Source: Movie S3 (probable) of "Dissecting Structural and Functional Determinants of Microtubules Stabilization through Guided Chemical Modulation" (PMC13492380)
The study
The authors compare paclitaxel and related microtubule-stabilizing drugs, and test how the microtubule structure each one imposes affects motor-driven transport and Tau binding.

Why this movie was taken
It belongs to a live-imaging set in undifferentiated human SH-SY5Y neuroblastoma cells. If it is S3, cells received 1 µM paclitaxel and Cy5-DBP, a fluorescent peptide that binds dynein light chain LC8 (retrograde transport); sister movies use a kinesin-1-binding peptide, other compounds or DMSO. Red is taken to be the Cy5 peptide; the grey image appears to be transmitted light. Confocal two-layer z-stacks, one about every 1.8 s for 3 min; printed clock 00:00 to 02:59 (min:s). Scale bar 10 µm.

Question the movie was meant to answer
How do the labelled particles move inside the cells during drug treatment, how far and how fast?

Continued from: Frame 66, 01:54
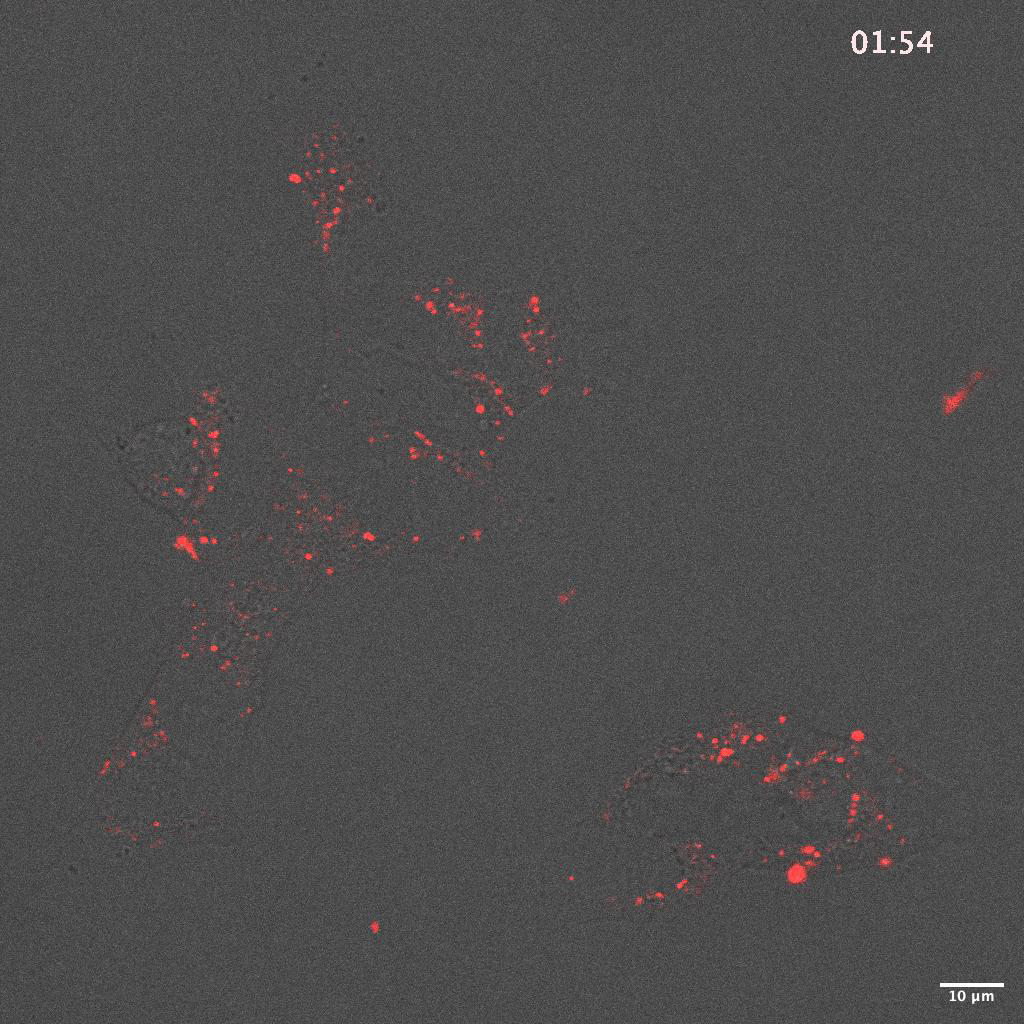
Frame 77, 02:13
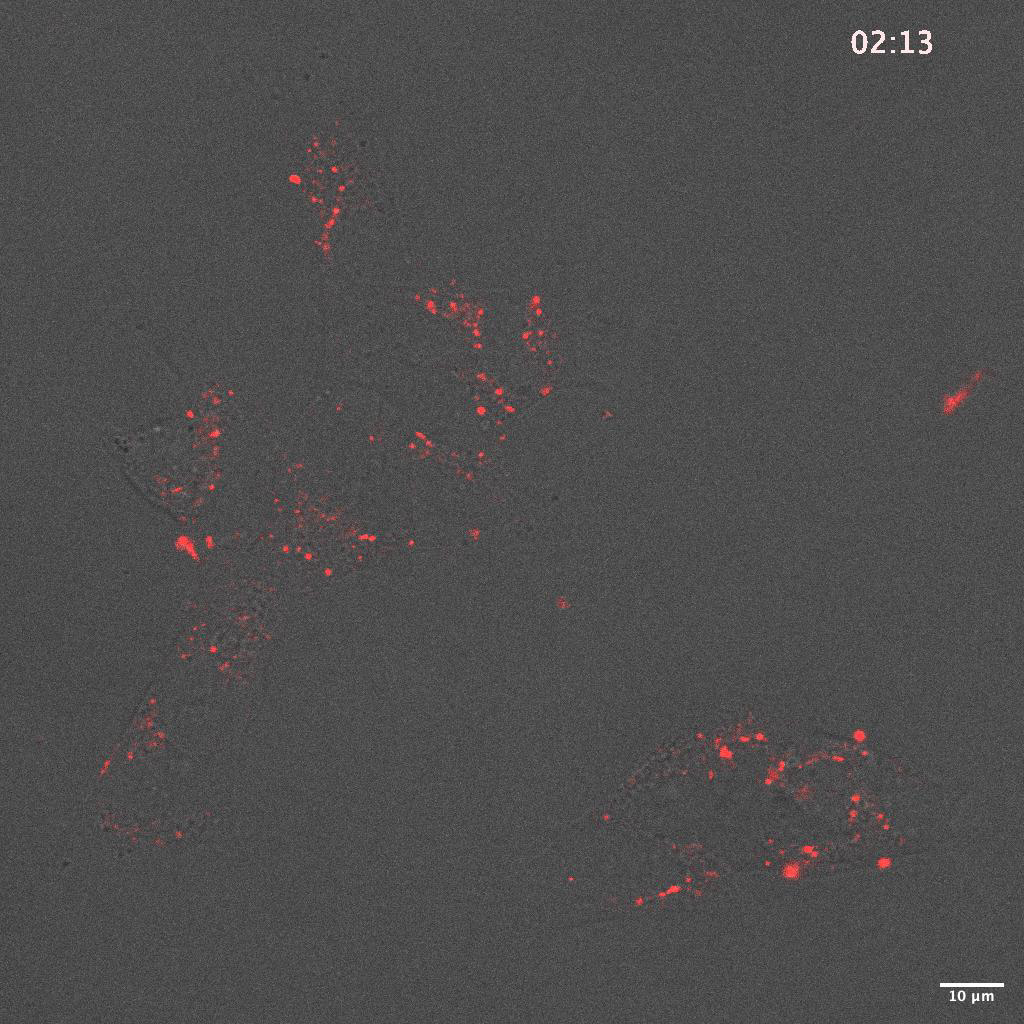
The lower cluster still lets its cargo move only locally, but one of its largest bodies is not permanently fixed. The domed cell's big marginal body nearly holds station until about 02:08, then shifts about 0.6 µm by 02:13, with the quickest part in about 4 s. Its close neighbours move less, so whole-cell drift does not fully account for it. A brief motor pull, a flexing microtubule bundle or cortical contraction could, and if it sits on the surface, membrane movement could too; its simultaneous dimming suggests it also left best focus.

In the flat left cell, the punctum row shows the clearest transport of this interval. A bright punctum slides about 2 µm outward along the row between 01:56 and 02:03, and the row then draws into a short, bright streak. Vesicles are probably crowding on a shared track, though fusion cannot be excluded.

The spot over the upper lamella, seen intermittently since 01:07, vanishes between 02:04 and 02:08 without a visible return run. The extra punctum in the nearby column is also lost.

Beyond the group's right edge, the small body drifts about 5 µm obliquely outward, further weakening dynein delivery. The body in open medium wanders irregularly, as free probe would.

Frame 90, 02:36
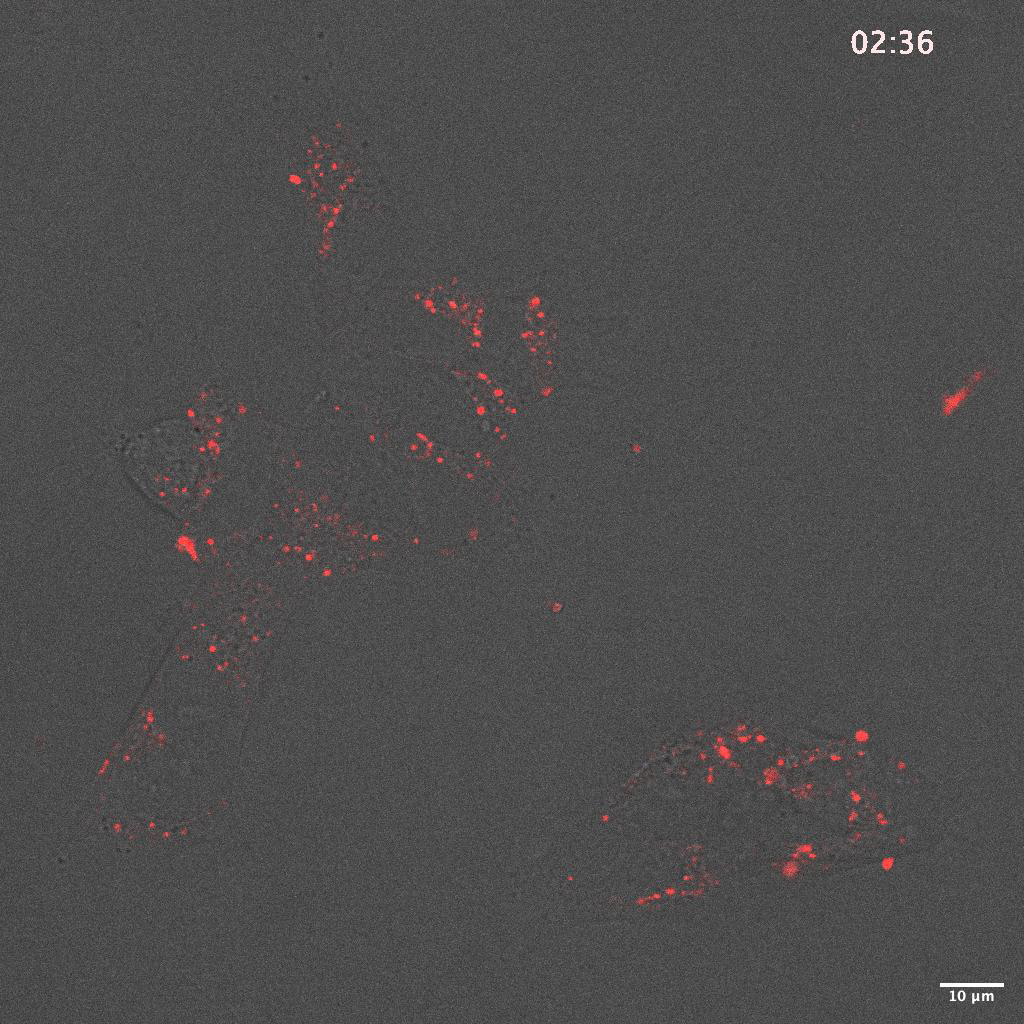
The cells still confine their cargo to short local rearrangements, and several ambiguities now resolve. In the flat left cell of the lower cluster, the bright streak reported at 02:13 is a row of separate puncta again by about 02:20, so its vesicles were probably crowding on a shared track rather than fusing. Beside the domed cell's large marginal body, which stays put but dims further, a punctum is now seen close to the bright pair while three smaller neighbours are lost. One could have travelled about 2 µm inward, but I cannot link them, and a focus change would explain the joint dimming.

In the lower-left cell of the group, puncta sharpen near where they had faded, supporting that earlier focus explanation over loss of cargo.

The small body beyond the group's right edge, if the same one, ends about 7 µm farther out and sideways, at times visible only in transmitted light. With another body appearing briefly in open medium, this favours loose particles over motor transport.

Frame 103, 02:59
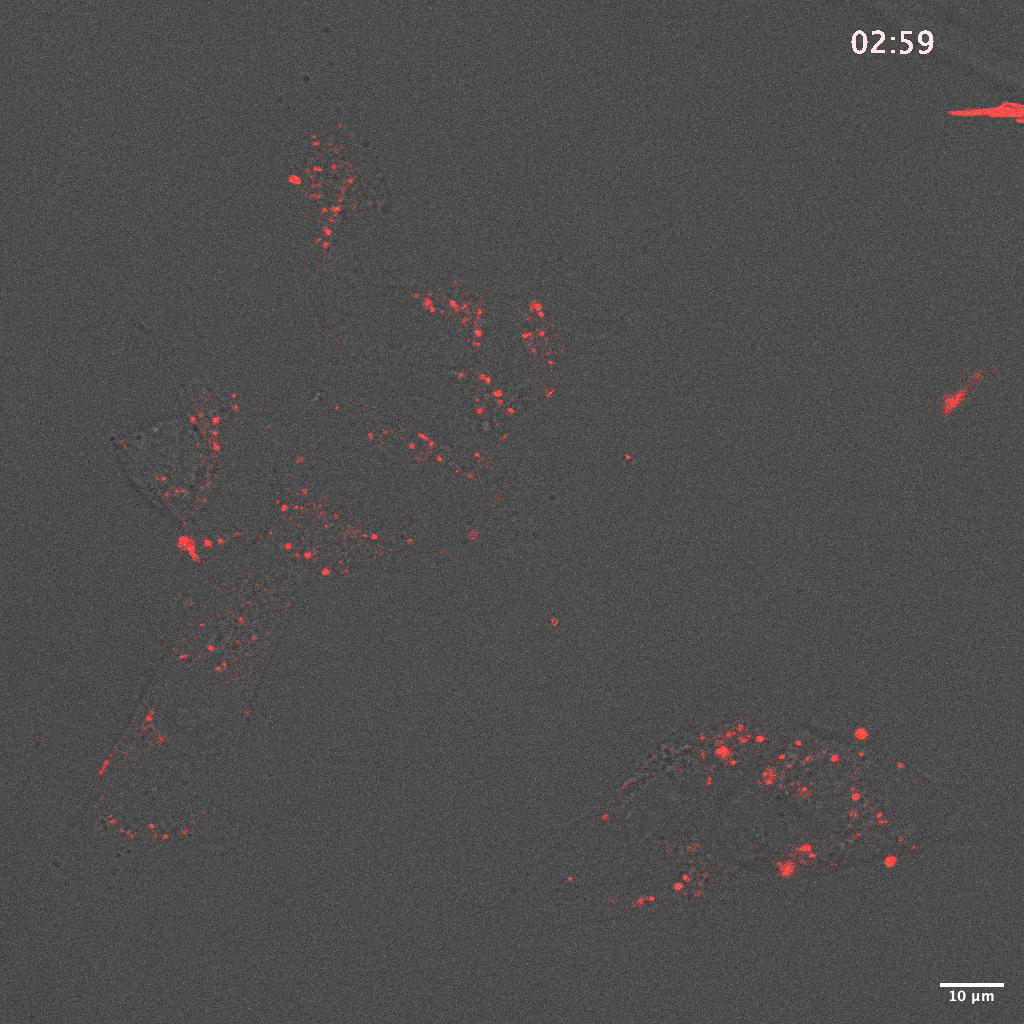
The cells end the recording still moving cargo only locally. In the flat left cell of the lower cluster, the row's brightest punctum slides about 1.5 µm toward the cell interior between about 02:40 and 02:48 and stops beside another punctum. It was followed at each step, and this is opposite to the outward slides seen earlier on the same line, so this row is probably a shared track used in both directions. The domed cell's large marginal body sharpens again while shifting about 0.6 µm, so its earlier dimming was probably focus rather than probe loss. Small puncta become visible between the upper-left cell's bright body and the group, but no run shows their source.

The fastest large movement lies outside these cells: an elongated probe-rich body enters from beyond the field at about 02:48 and sweeps several micrometres by 02:59. It is probably drifting membrane debris or aggregated peptide, or possibly an off-field cell's process, and it should not be counted as organelle transport.

Over three minutes, runs were typically 2 to 3 µm, separated by long pauses. One treated field cannot assign that pattern to paclitaxel or to dynein.

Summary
SH-SY5Y cells move membrane cargo along microtubules, where dynein and kinesins compete and tethers can hold cargo still. Here the probe sits in discrete puncta, probably endosomes or LC8-associated clusters, mostly in granular cytoplasm beside the nuclei of a large cell group and a lower cluster of at least three cells. Most bodies stay parked. A few make runs of 2–3 µm between pauses: outward at the lower cluster's upper side (00:19–00:26), sideways inside the group (00:42–00:49), and back and forth along one row in the flat left cell (01:15–01:24, 01:56–02:03, 02:40–02:48). In a broad upper-left process, one punctum travels about 6 to 7 µm inward by 01:47 in hops and pauses. Another creeps 5 µm down a protrusion by about 00:51 and stalls.

The large body on the domed cell's lower margin comes into focus from about 00:30, then shifts about 2 µm by 02:59, mostly after 02:08. The widest movements, beyond the group and in open medium, have the irregular steps of freely diffusing particles. The overall cell layout hardly changes.

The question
The movie answers this partly. Intracellular cargo is mostly confined: a typical tracked punctum shifts only about 0.2 µm in 14 s. Runs average 0.2–0.4 µm/s, while the protrusion punctum creeps near 0.1 µm/s. Dynein in living HeLa cells averages 1.2 µm/s in runs of about 2 s (PMC13016606), roughly one frame here, so these averages probably blend fast runs with pauses and are lower limits on motor speed. The spot at 01:07–01:10, near 0.8 µm/s, is not securely one vesicle.

In what is probably the matching DMSO movie, puncta move more after stage drift is removed: about 0.3 µm in 14 s, with directed runs two to three times as frequent. That agrees in direction with the study's own result, about 20% less displacement with paclitaxel and unchanged speed. One field each, at different magnification and brightness, cannot establish the size of the effect. Motor identity and microtubule polarity remain unanswered, because tracks are unlabelled.

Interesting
First, two inward movers differ in style. The process punctum hops at about 0.4 µm/s and pauses, suggesting dynein. The protrusion punctum glides steadily and slows, at a rate just above the 1–5 µm/min of actin retrograde flow on other cells' protrusions (PMC2518865). I am confident of the motion, not the cause. Inhibiting dynein or myosin II separately would distinguish them.

Second, one row in the flat cell carries puncta outward twice and inward once, with crowding and separation between. Confidence is good for the shared line and low for the cause; opposed motors, obstacles or bundle junctions could each stop vesicles there. Tracking puncta over labelled microtubules with and without drug would test whether stopping sites match lattice features.

Third, a large interior body in the lower cluster loses about half its signal, mostly by 00:56, yet persists in place, while the bright body on the domed cell's upper margin loses only about a tenth. It could be a vesicle cluster dispersing, although focus loss could mimic this; confidence is low. Faster, deeper z-stacks with Rab7 or LAMP1 markers would test it.

